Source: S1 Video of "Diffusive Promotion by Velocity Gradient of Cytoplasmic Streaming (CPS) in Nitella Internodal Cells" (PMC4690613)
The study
The authors inject fluorescent tracer nanoparticles into the giant internodal cells of the green alga Nitella flexilis to measure flow in the vacuole and cytosol. Because injection means piercing the cell, they first test how the cell responds to a needle alone.

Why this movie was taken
It records the needle-insertion step. An untreated cell, held under a 10% agar gel layer, is left for about 5 min before a micromanipulated glass needle is inserted quickly through the cell wall. Single-panel colour transmitted-light view, inverted microscope, 10× objective (NA 0.3), focused at the centre of the cell. No fluorescent marker: the green comes from chloroplasts fixed inside the cell wall, and visible organelles and vesicles moving past them serve as natural tracers of streaming. The method states capture at 15 frames per second, 640 × 480 pixels; whether the file plays in real time is not stated. No clock or scale bar.

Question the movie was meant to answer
Does inserting a needle affect the motion of visible particles in the cell, and if so, how and how soon?

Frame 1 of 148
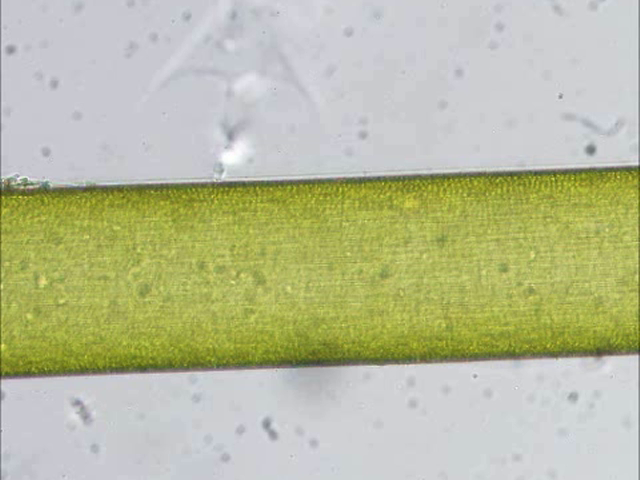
This is a single giant Nitella internodal cell, a cylinder in which a thin layer of cytoplasm surrounds one huge central vacuole. Its chloroplasts sit in the stationary cortex just beneath the wall, packed in files that give the cell its fine lengthwise grain and look densest at the flanks, where the light crosses the curved layer edge-on. From other work on characean algae, actin bundles lie along the inner face of these files, and myosin XI hauls endoplasmic organelles along them at tens of micrometres per second. The moving endoplasm drags the vacuolar sap with it, mixing a cell too long for diffusion to serve. The membrane is also excitable: touch or wounding can fire an action potential, raising cytosolic calcium and halting streaming within about a second. A needle therefore tests both mechanical damage and this alarm response.

At present the cell appears intact and turgid: its wall is smooth and undented, its chloroplast files are unbroken and no contents are leaking. No needle is in view yet. The faint refractile mark that reaches the wall on one flank lies in the gel and is probably a track left in the agar. Rounded bodies, probably vesicles or organelles, are scattered over the chloroplast layer and will serve as tracers. The cell is presumably streaming, but one still cannot show that.

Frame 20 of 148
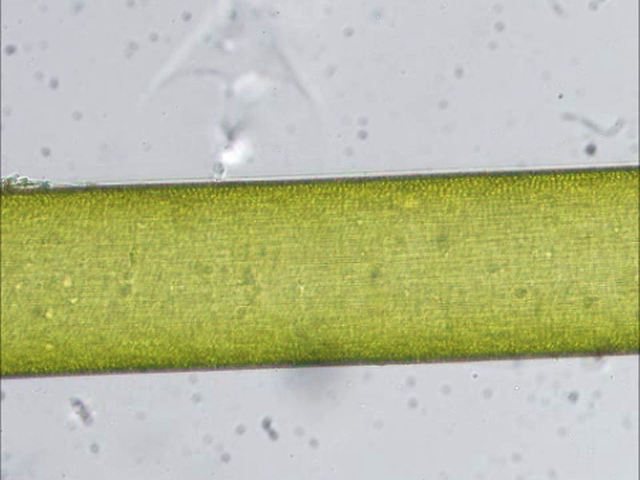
The cell is streaming steadily, with two opposed flows running lengthwise. Dark rounded bodies in the middle of the cell travel one way, while bright specks in the same region travel the other way and even faster near the flank farther from the gel mark. The chloroplast files stay put, so the inner contents are moving and not the whole cell.

This fits the characean loop, in which oppositely oriented actin tracks drive up- and downstream bands. The two streams overlap in projection, probably because they lie at different depths. Near-central bodies shift about a tenth of the cell's width, whereas one speck near that flank covers about a quarter. The slower bodies may ride in vacuolar sap, where shear brings the velocity toward zero between the streams.

No needle has reached the cell and no tracer pauses, which makes this a useful pre-insertion baseline.

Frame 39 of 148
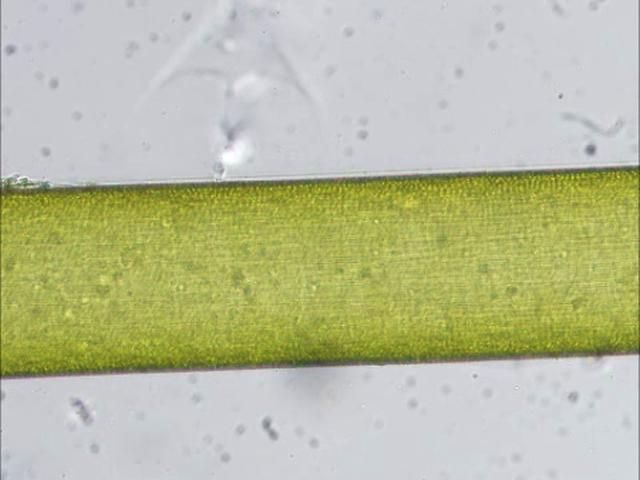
The cell is still streaming undisturbed, so this interval extends the baseline. Bright bodies in the middle and dark bodies beside them keep moving in opposite directions without pausing. Near the centre, a bright body and a dark one come together and overlap without deflecting each other, which strengthens the case that the two streams lie at different depths. Bright and dark may therefore mark positions above and below focus, not two kinds of organelle.

Speeds differ even within one stream: the fastest bright body near the midline covers about a fifth of the cell's width, while neighbours cover a third to a half of that, and one dark cluster barely drifts. Close to the flank with the gel mark, blurred bodies run in both directions at about twice the fastest midline rate, covering over two-fifths of the cell's width. Faster flow at the margin is what a motor-driven peripheral cytoplasm dragging the sap would give, with the slowest bodies probably near the neutral plane.

No needle is in view and the wall is undented, so the cell has yet to face the stimulus.

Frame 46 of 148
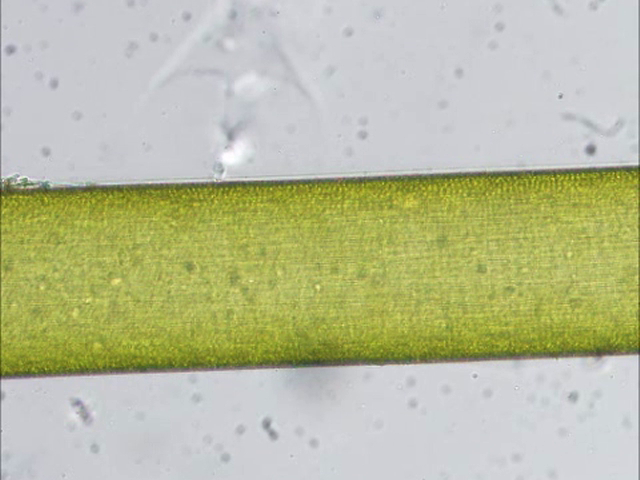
The cell keeps streaming at its baseline rate, and no needle has yet reached it. One bright body near the midline advances a little under a tenth of the cell's width in this shorter interval, the same rate per frame as over the previous one. Other bright bodies move much less, so the velocity gradient persists, and the chloroplast files stay fixed.

Myosin is therefore probably still pulling the endoplasm steadily. Bodies that look slow here were already slow before, so they do not signal the start of an arrest; an action potential would be expected to slow tracers throughout the view. The last frames before the stimulus thus close an undisturbed baseline of about three seconds, at 15 frames per second, against which any later change can be judged.

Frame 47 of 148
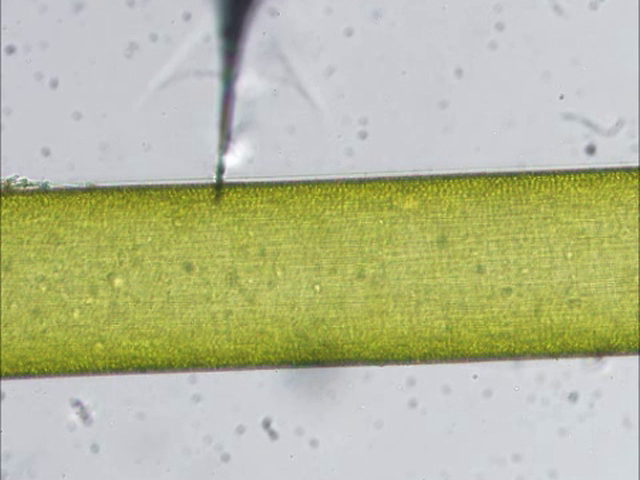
The cell takes the stimulus in this single frame: a tapered glass needle crosses its near flank, and the tip now overlaps the chloroplast layer by roughly a tenth of the cell's width. The wall stays straight on either side, which favours a quick puncture over a blunt push, although a tip lying above or below the focal plane could look the same. At that depth it has probably passed the plasma membrane and thin cytoplasm, perhaps reaching the vacuole. No sap or chloroplasts escape, so any hole is probably plugged by the glass for now.

Tracers barely shift, but even the fastest body near the midline would move only about a hundredth of the cell's width per frame at baseline speed, so this cannot show an arrest. Any depolarisation and calcium entry would only be starting.

The needle comes in along the faint mark in the gel, so that mark was probably an earlier needle track in the agar.

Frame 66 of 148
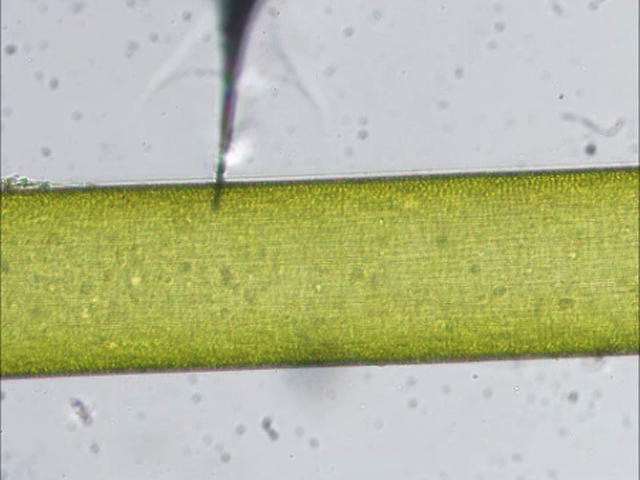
The cell brings its streaming almost to a stop shortly after puncture. A bright body near midline, close to the needle, keeps its full speed for about four frames, then slows over the next eight or so, covers about a tenth of the cell's width in all, and is nearly still by about frame 60. Bodies of both streams lose half their speed around frame 52, those about two cell widths along the cell no later than those near the needle. At 15 frames per second, half the speed is gone in about a third of a second and nearly all of it within a second.

Loss of motion in both directions and away from the wound favours a propagated alarm over the glass blocking one track. Probably an action potential has raised cytosolic calcium and inhibited myosin XI. The sap should follow the motor layer almost at once, because viscosity dominates at this scale, so the gradual slowing probably reflects motors switching off over several frames.

The tip sinks slightly deeper within the first few frames and then stays still, so the needle is not moving when the tracers stop. The cell keeps its width and leaks nothing visible, which argues against pressure loss. Voltage and calcium are not measured here.

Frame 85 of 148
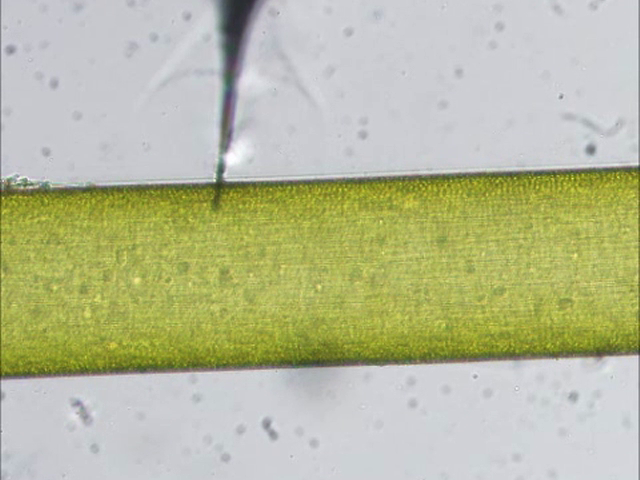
The cell stays almost arrested, so the slowing is sustained and not a brief jolt from the puncture. The arrest is not complete, though. Most bodies creep on in the direction they were streaming before, typically at about a tenth of their own baseline speed. The bright body near the midline advances about half a percent of the cell's width, and the largest shifts, about 2%, are in bodies far along the cell.

Both streams still creep, in opposite directions: on the far side of the needle, dark bodies edge toward it while bright bodies edge away. Seepage of sap to the wound would draw both the same way, so it cannot explain the pattern, and sap momentum should have died out within a fraction of a second. The fixed chloroplasts rule out movement of the whole cell. A little myosin activity therefore probably remains.

The needle is stationary, the cell keeps its width and no contents visibly escape. This continues to favour calcium inhibition of myosin over turgor loss. Recovery in characean cells typically takes minutes [PMC4958633], so its absence over this roughly 1.3 seconds (at 15 frames per second) says nothing yet about permanent damage.

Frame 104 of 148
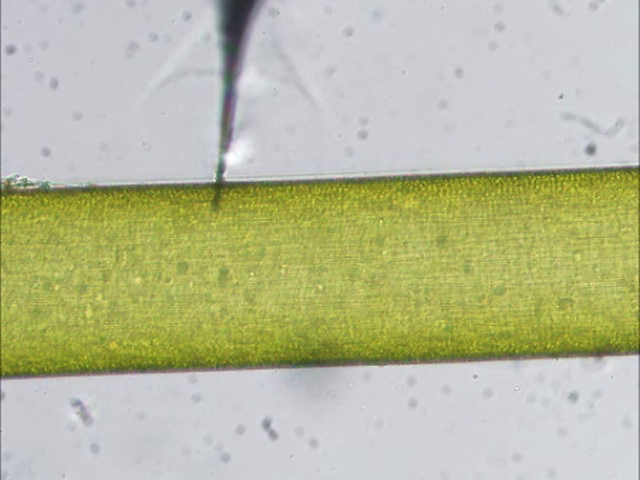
The cell stays nearly arrested, and the slow creep in both streams continues at about the same rate as before. Bodies shift a median of about 0.6% of the cell's width over this interval, against roughly a tenth for typical central bodies in an equal baseline interval. The midline bright body still edges forward, and far along the cell dark bodies edge toward the needle while bright ones edge away. The chloroplast files are fixed, so this is motion of the contents.

Because the two streams keep their original, opposite directions, weak residual motor drive remains the best explanation, and seepage of sap toward the wound does not fit. The creep is too slow to notice over a few frames and shows only when positions are compared across the interval.

At 15 frames per second, the cell has been at this low level for about three seconds. The needle is still, and the cell keeps its width with no visible leak, so gross collapse still does not explain the halt. In other characean work, high calcium stops streaming through the myosin, which drives streaming only when dephosphorylated [PMC4958633]. A deep but incomplete stop fits partial inhibition of that kind, though lasting injury is not excluded.

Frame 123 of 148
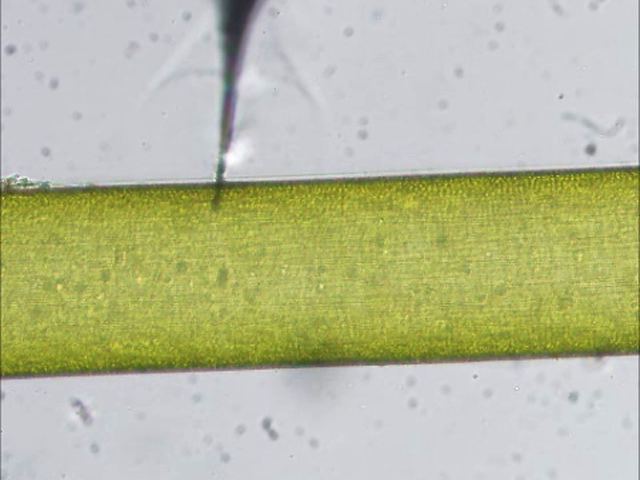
The cell remains close to arrest, with no sign of streaming restarting. Its two streams still creep in their original directions, at a median of about 0.5% of the cell's width over this interval, so the residual motion has neither died away nor built up. The midline bright body advances a little over 1% of the cell's width. At 15 frames per second, the near-standstill has now lasted about four seconds; a body at the fastest midline baseline speed would have crossed more than half the cell's width in that time.

Because the sap has no motor of its own, its slow opposed creep implies that the cytoplasmic layer driving it is also still moving weakly on both sides. There is no common drift toward the puncture, which argues against a detectable leak, and the cell keeps its width and orderly chloroplast files. Calcium-inhibited myosin remains the likeliest cause. Even if an action potential has already ended, motility would be expected to lag behind, since calcium must be cleared and the motor reactivated; neither step is visible here.

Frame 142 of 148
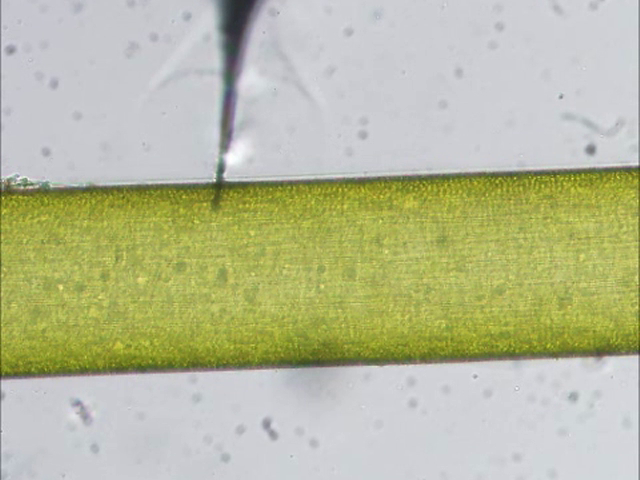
The cell stays near arrest, and the residual creep goes on unchanged: bodies of both streams move a median of about 0.6% of the cell's width over this interval, mostly in the direction they streamed before. At 15 frames per second this state has lasted about five and a half seconds, far longer than the second or less between puncture and near-arrest.

The motor layer is therefore held at a low, roughly constant level, most simply because most myosin is still inhibited by calcium. A steady rate gives no hint of recovery beginning, and none of motility failing further. The needle stays in place, so wound-site calcium entry could be prolonging the block, but that is a guess. The cell keeps its width and orderly chloroplast files and leaks nothing visible, so gross turgor loss remains unlikely.

The movie shows that insertion is soon followed by a sustained, nearly complete halt. Only a later restart, typically after some minutes in other characean cells [PMC4958633], would show whether this one is reversible.

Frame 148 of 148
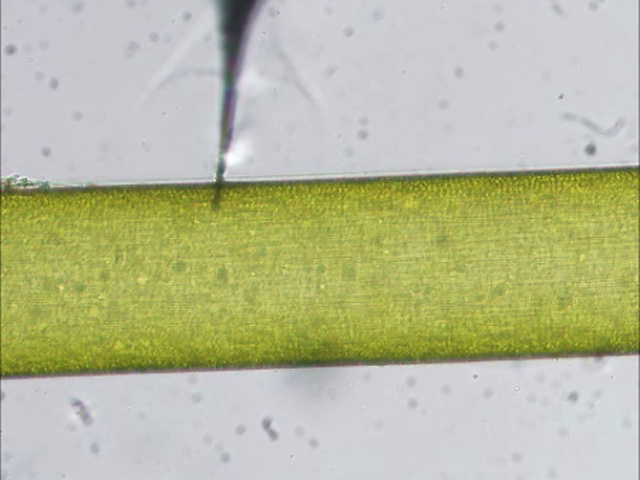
The cell ends the movie still close to arrest, with no restart about six seconds after streaming all but stopped (at 15 frames per second). The bright and dark bodies show no visible shift both beside the needle and about two cell widths along from it, although the fastest midline body at baseline would have moved about 6% of the cell's width in this interval. The slow creep would be too small to see over so few frames.

The reach of the halt helps identify the signal. Calcium diffusing from the puncture could not cover such a distance in the second or so before the halt. An action potential, which travels at about 1 cm per second in characean cells [PMC4590424], could cross this view in a fraction of a second and raise calcium along the way. This also weakens my guess that local calcium entry at the wound prolongs the block, at least for distant cytoplasm.

The wall, width and chloroplast files still look intact, so the cell has probably switched most of its motors off rather than collapsed. Calcium inhibition of myosin remains inferred, and recovery lies beyond this recording.

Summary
A Nitella internodal cell circulates its contents because myosin carried along cortical actin drags the endoplasm, and the endoplasm drags the vacuolar sap; this mechanism is known from other characean work. Times assume 15 frames per second and real-time playback. From 0 to about 3.1 s (frames 1-46), the cell streamed steadily, with no needle in view: bright and dark bodies moved lengthwise in opposite directions past fixed chloroplast files, fastest near the flanks. At about 3.1 s (frame 47), a needle crossed the near flank and reached about a tenth of the cell's width. Both streams lost half their speed by about frame 52 and were nearly still by about frame 60 (3.9-4.0 s). Until the end at about 9.8 s, bodies only crept on, mostly in their original directions, at roughly a tenth of baseline speed or less. The cell's width, wall and chloroplast files looked intact and nothing visibly leaked. Probably the puncture fired an action potential, and the resulting calcium rise inhibited myosin.

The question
Yes. Inserting the needle nearly halts visible particles in both directions, beside the needle and about two cell widths away, with half the speed lost in about a third of a second and nearly all in just under a second at the stated frame rate. The movie answers whether and how soon clearly for this cell. Frames 1-46 show motion, frame 47 insertion, frames 47-66 the stop, and frames 66-148 the near-standstill with slow creep. The needle is still when the tracers stop, and unmoved chloroplasts argue against whole-cell displacement. It answers mechanism only partly: voltage, calcium and turgor were not measured. It does not show recovery, a no-puncture control or repeats, and the lag depends on playback being real time. The companion movie, S2, shows the same field with the needle in and opens with streaming under way, so this cell evidently recovers with the glass in place; streaming stops again soon after the needle is withdrawn.

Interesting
1. Residual creep: of about fifty tracked features, some of them edges of the same body, about four in five keep moving in their pre-puncture direction from frame 66 to 142, at a nearly constant median rate of about 0.6% of the cell's width per 19 frames. Both streams creep in opposite directions while chloroplasts stay fixed, which suggests weak remaining motor drive rather than seepage toward the wound. Fairly confident of the creep, moderately of its cause; test with simultaneous calcium imaging.

2. Distant, near-simultaneous arrest: this fits an electrical signal rather than calcium diffusing from the wound. Near and distant bodies lose half their speed at the same frame within the resolution here, as expected for an action potential travelling at about 1 cm per second [PMC4590424]. Fairly confident it is propagated, less so that it is an action potential. Test with distant voltage electrodes, calcium imaging and blockers of excitation; a pressure signal should survive the blockers.

3. Opposed bodies overlap without deflecting, and bright or dark appearance mostly tracks direction. They probably lie at different depths, on either side of focus, rather than being two organelle types. Moderate confidence; test by refocusing during streaming: the contrast should reverse if depth sets it.

